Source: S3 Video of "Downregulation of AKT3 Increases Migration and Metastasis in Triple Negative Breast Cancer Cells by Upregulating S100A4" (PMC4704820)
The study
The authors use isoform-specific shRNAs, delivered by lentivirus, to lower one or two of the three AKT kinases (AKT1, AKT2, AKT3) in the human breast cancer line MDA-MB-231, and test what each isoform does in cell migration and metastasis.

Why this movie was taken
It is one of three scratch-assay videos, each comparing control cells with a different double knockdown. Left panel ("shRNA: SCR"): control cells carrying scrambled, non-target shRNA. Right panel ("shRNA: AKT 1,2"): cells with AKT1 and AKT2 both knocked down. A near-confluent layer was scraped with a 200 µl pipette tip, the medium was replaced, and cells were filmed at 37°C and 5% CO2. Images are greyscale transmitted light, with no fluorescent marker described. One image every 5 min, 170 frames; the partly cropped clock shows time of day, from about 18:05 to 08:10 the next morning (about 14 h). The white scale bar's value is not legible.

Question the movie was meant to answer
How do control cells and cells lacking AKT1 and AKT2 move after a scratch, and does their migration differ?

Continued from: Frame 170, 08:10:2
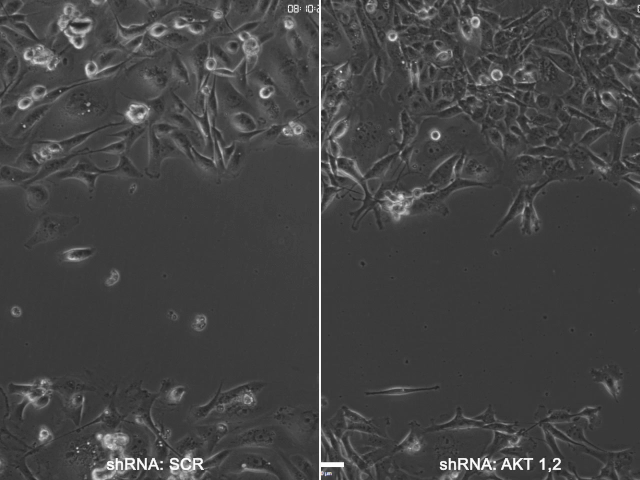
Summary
MDA-MB-231 cells invade open space mostly as loosely connected individuals, using cycles of protrusion, substrate grip, contraction and rear release. Tip scratching left two bare gaps at 18:05. Control cells spread broad lamellae and flattened along the edge. AKT1/2-depleted cells moved out singly from about 20:20-20:50, many as narrow spindles, then repeatedly rounded, re-spread and turned (22:30-00:15), although some very broad, flattened cells occur there too. From about 01:55 the leading pair, joined end to end, probably pulled in opposite directions until the strand between them parted by 03:35. A control cell also escaped alone by 03:45, then joined a chain along the edge by 06:25. Both populations kept dividing, with knockdown divisions at 21:10, 21:45 and 00:35 and control divisions at 21:50, 23:15, 02:30, 03:55 and 07:45; mitotic rounding interrupts crawling.

Each interval changed little, but both gaps narrowed steadily from both edges and were still open at 08:10.

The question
The movie answers it in part. Lowering AKT1 and AKT2 does not abolish protrusion, release, migration or division. Style appears to differ, with narrower, more changeable knockdown cells and broader, more edge-bound controls, but broad cells occur in the knockdown and spindles and solitary escape in controls (03:45, 05:40).

Closure does not differ: from 18:25 to 08:10 each gap lost about a third of its open area in view. The companion videos show the same control recording beside the other two pairs, and there the AKT2,3 panel lost about half and the AKT1,3 panel about two thirds to three quarters. Loss of AKT1 and AKT2 together is thus the pair that did not speed closure, which hints that AKT3 may restrain migration here. In IBH-6 breast cancer cells, AKT1 restrains and AKT2 promotes migration, and lowering both increased it [PMC5347151], so opposing effects could cancel in one line and not in another. These are single fields; cell density, starting edges, division and isolated cells in the control gap confound them. Replicate wells, cell tracks and knockdown levels are needed.

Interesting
1. Some knockdown cells round and re-spread without visible daughters (22:30-00:15), distinct from the true divisions. This could reflect adhesion turnover or contractile bursts that erase polarity. Dependence on AKT is uncertain, since one isolated control did likewise by 04:45. Test with tracked paxillin and myosin reporters, Rho-kinase inhibition and shRNA-resistant AKT1 or AKT2 rescue.

2. Some knockdown spindles lengthen at both ends while barely moving, as the small leader does at 07:40 and 08:10. Balanced traction is probable, but force is not visible. Traction-force microscopy with Rac reporters, or laser cutting one end, would test it.

3. Very large, flattened cells persist in both panels, including one ahead of the knockdown edge from 18:10. Two unusually large knockdown spheres broke into clusters of bright lobes (04:20, 07:55). Polyploid cells dividing in several directions could explain both, but blebbing or death could also produce the lobes. Another, smaller knockdown cell stayed round from about 03:00 to 08:10, probably arrested or dying. Histone and spindle reporters, DNA-content imaging, senescence and death markers, counted in both lines, would separate these.

